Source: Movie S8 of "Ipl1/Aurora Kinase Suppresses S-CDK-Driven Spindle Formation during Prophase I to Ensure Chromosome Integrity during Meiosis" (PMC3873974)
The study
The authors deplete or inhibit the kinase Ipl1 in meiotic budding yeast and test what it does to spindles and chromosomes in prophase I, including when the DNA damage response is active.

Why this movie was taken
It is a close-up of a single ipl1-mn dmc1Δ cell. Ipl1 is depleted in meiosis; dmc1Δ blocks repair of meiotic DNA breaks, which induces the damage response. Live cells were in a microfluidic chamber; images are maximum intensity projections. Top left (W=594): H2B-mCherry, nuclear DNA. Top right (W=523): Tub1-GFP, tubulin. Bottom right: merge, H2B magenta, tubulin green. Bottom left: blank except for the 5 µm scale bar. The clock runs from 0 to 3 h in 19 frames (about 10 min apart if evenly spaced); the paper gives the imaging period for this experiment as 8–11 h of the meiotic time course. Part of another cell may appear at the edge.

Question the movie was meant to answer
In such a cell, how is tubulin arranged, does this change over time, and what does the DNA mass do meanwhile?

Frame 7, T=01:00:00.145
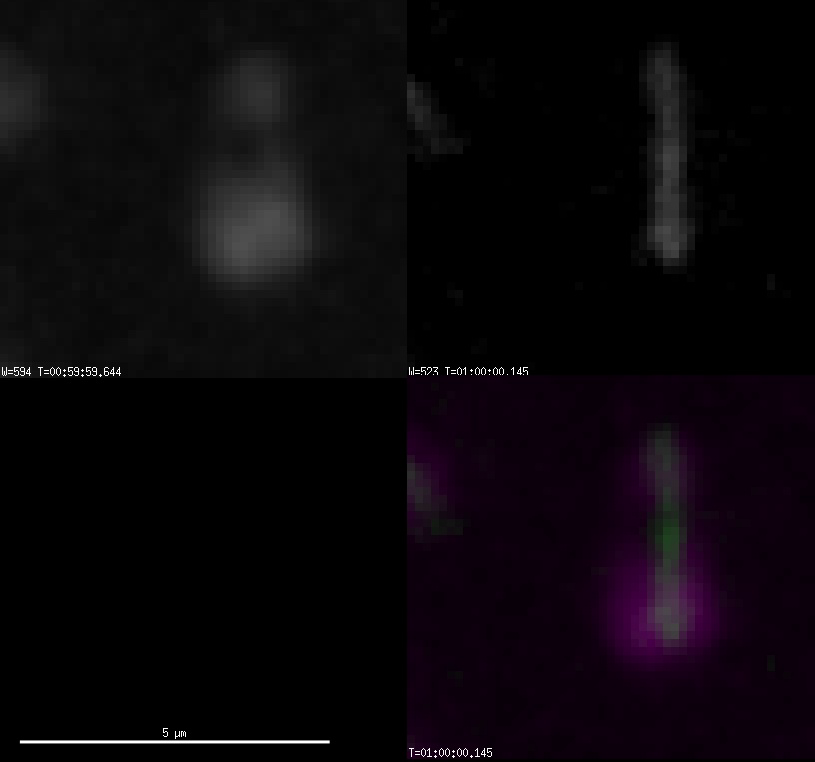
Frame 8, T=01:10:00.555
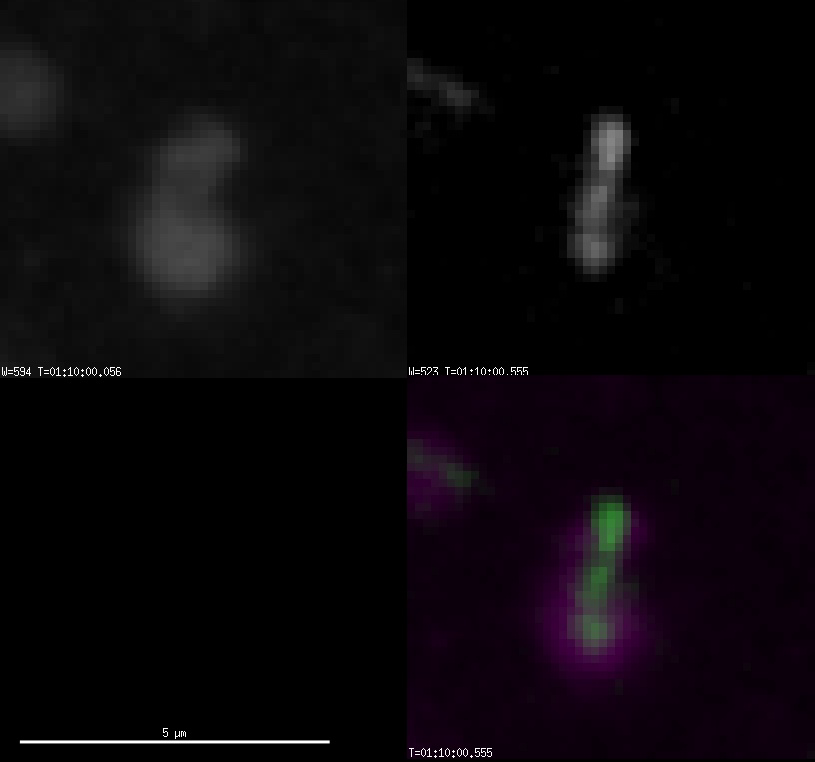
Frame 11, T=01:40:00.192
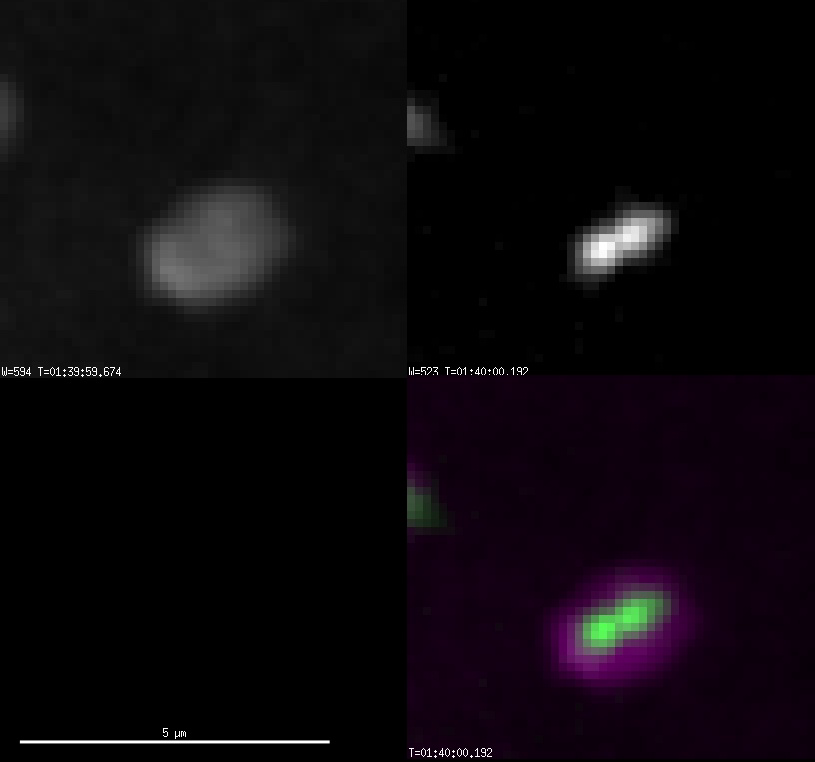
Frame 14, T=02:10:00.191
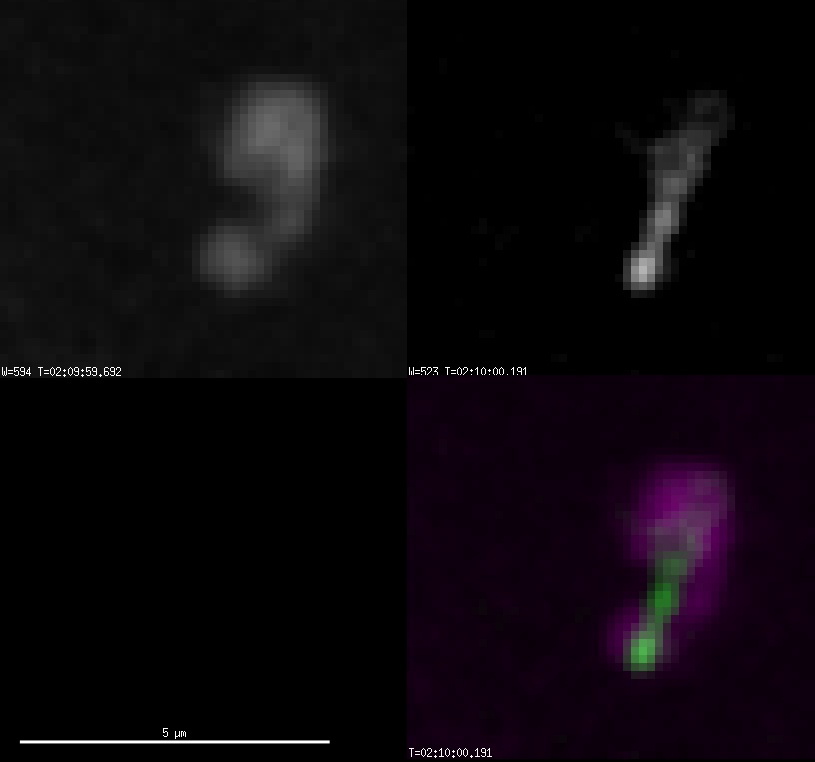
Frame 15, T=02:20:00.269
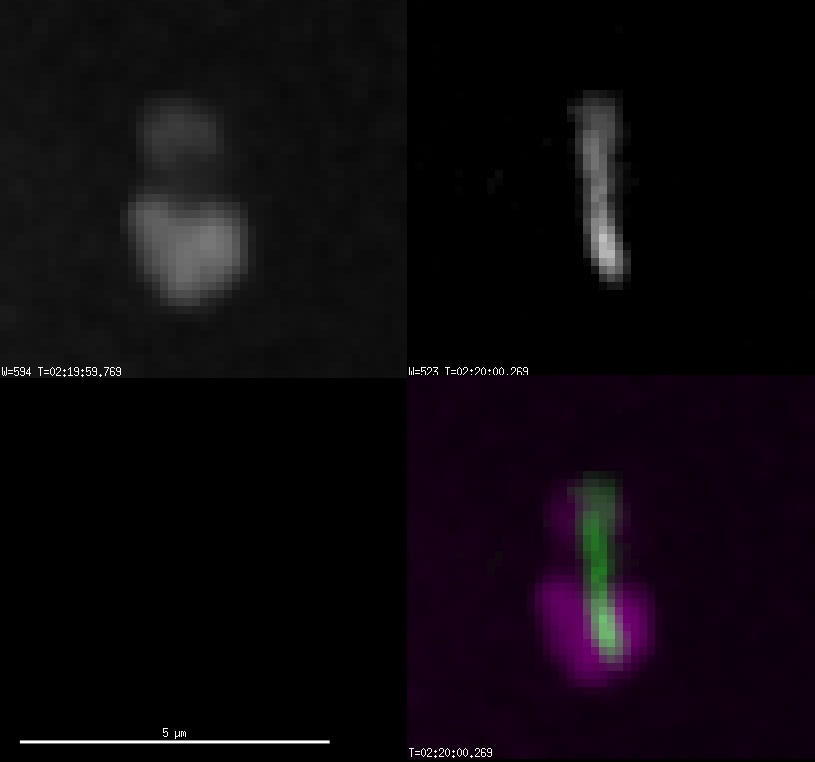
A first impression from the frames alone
A separated spindle closes to one compact focus for at least 10 min, then rebuilds slowly while the divided DNA merges and divides again. Seen: the tubulin bar is about 2.7 µm at 1:10 and a focus about 1 µm across at 1:20 and 1:30. It then measures about 1.9, 2.2, 2.6 and 2.9–3.6 µm from 1:40 to 2:10, and the H2B goes from two masses to one and back to two. Tilt alone explains this poorly, because the reopened bar lies side-on and is still short, and it lengthens at every step while the axis swings. Regrowth is about 1–1.7 µm in 30 min, much slower than fast anaphase elongation in budding yeast (established). Inference: pole separation is reversible in this cell, as if outward sliding force failed and was rebuilt. The focus might be two poles that came back side by side, or merely two close poles below resolution.

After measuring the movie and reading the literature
Yeast spindle collapses to a dot, then regrows
In one yeast cell stuck before its first meiotic division and lacking Aurora kinase, the spindle shrinks to a dot in two successive ten-minute frames and then lengthens again while the DNA rounds up and splits again, which is the elongation-collapse behaviour the source paper describes and shows frame by frame for this same cell.

Limits first: poles are unmarked, images are 2D projections, and frames are 10 min apart. Whether two poles came back together, and whether outward force failed, could not be tested.

This cell should wait in meiotic prophase I with unseparated poles and a single tubulin dot. Without Ipl1 it builds a spindle too early. The finding says this spindle closes to a dot and reopens.

In the pixels it does, in 1 of 1 cell. The bar measures 2.59 µm at 1:10, then 0.86 and 0.96 µm at 1:20 and 1:30, then 1.63, 1.94, 2.26 and 2.79 µm to 2:10. The focus, 0.7-0.8 x 0.6 µm, has the size of dmc1Δ tubulin dots (median 0.73 x 0.59 µm, 126 objects). Chromatin goes from a necked mass to one round mass, then to bridged lobes and two masses.

Tilt is the serious rival. A simulated tumbling rod rarely shows two successive near-axial views (under 0.3% of runs if free, up to about 3% if slow; the axis here swings fast). Against me, a 2.5 µm fixed rod is not rejected by the overall lengths (p = 0.07), and H2B area is smallest at the focus, as tilt would also give. Saturation limits brightness tests. I put real shortening at about 80%.

In the same-genotype field movie, 3 of 17 tracked cells that ever had a bar go clearly bar, dot, bar, with 1 more weak case; 2 further automatic hits were diffuse speckle and were rejected. Identity swaps are possible, so this is no rate. The single ndt80Δ ipl1-md cell shortens from 4.0 to 1.3 µm and back without reaching a dot. In dmc1Δ no clear bar was seen; its 5 longest objects were blurs, a fragment or paired dots.

The 'slow regrowth' emphasis does not hold. All 3 clear reopenings in the field movie took one 10 min step, and this same cell gained 1.5 and 1.7 µm in single steps at other times. Slow rebuilding is 1 of 4 events.

The source paper already reports the finding. Fig. 5F is this cell, with the dot at 9.20 and 9.30 h; the text calls it elongation-collapse, in concert with attempts at nuclear separation, and suggests causes. The other figures viewed (3, 6, 7, 8) and the strain table add no length trace. Only lengths, dwell and rate remain unreported, and they do not change the conclusion.

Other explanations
1. Tilt of an unchanged spindle toward the optical axis, about 12%. For: 2D projections, H2B area, KS at 2.5 µm, higher peak when short. Against: needs two successive near-axial views in a fast-tumbling cell. Partial tilt can still shape the smooth 1:40-2:10 lengthening. 2. Spindle disassembly leaving tubulin at one pole (or two separated poles, one unseen) and reassembly: about 6% as a distinct case. For: several S7 cells go to diffuse tubulin. Against: single bright focus, no second spot. 3. Focus, bleaching, saturation or splicing: under 2%; clock continuous, focus compact at three thresholds, H2B changes too. 4. Swap to another cell: under 2%; position roughly continuous and neighbour at the edge.

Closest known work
Nearest opened: PMC3873974 (source): same cell, same event, same reading; left as new is only the arithmetic (lengths, dwell, rate) and a hand-checked 3 of 17 in S7. It cites refs 23 and 24 for Ipl1-depleted ndt80Δ spindles; I did not find those papers in the search. PMC3525924 (eLife 2012; a term search inside it returned no match; abstract only read): premature microtubule-kinetochore interactions in meiotic prophase, no collapse found. PMC2865516 (abstract only): Clb/CDK and kinesin-5 in mitotic pole separation. PMC6854041 (abstract only): kinesin-5/kinesin-14 balance in Candida. The last two bear only on the untested force idea.

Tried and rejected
Summed tubulin as a tilt test: falls 455k to 296k at the focus, but a maximum projection does not conserve signal and the focus is saturated; undecided. H2B area: smallest at the focus, fits tilt or merging. First automatic S7 count (7 of 18 tracks) rejected: threshold cut off dim bar ends. Recount at 25% gave 6 of 17; crops cut this to 3 clear and 1 weak; matching steps reach 1.7 µm per frame in tracks 3 and 12, so identity swaps are not excluded. First length rule failed on dim frame 5 (1.91 µm in a check, 3.56). S6 objects above 1.2 µm (5): three faint or diffuse blurs, one edge fragment, one pair of dots over two H2B masses; no clear bar. Idea that rebuilding after full collapse is slow: not supported by S7.

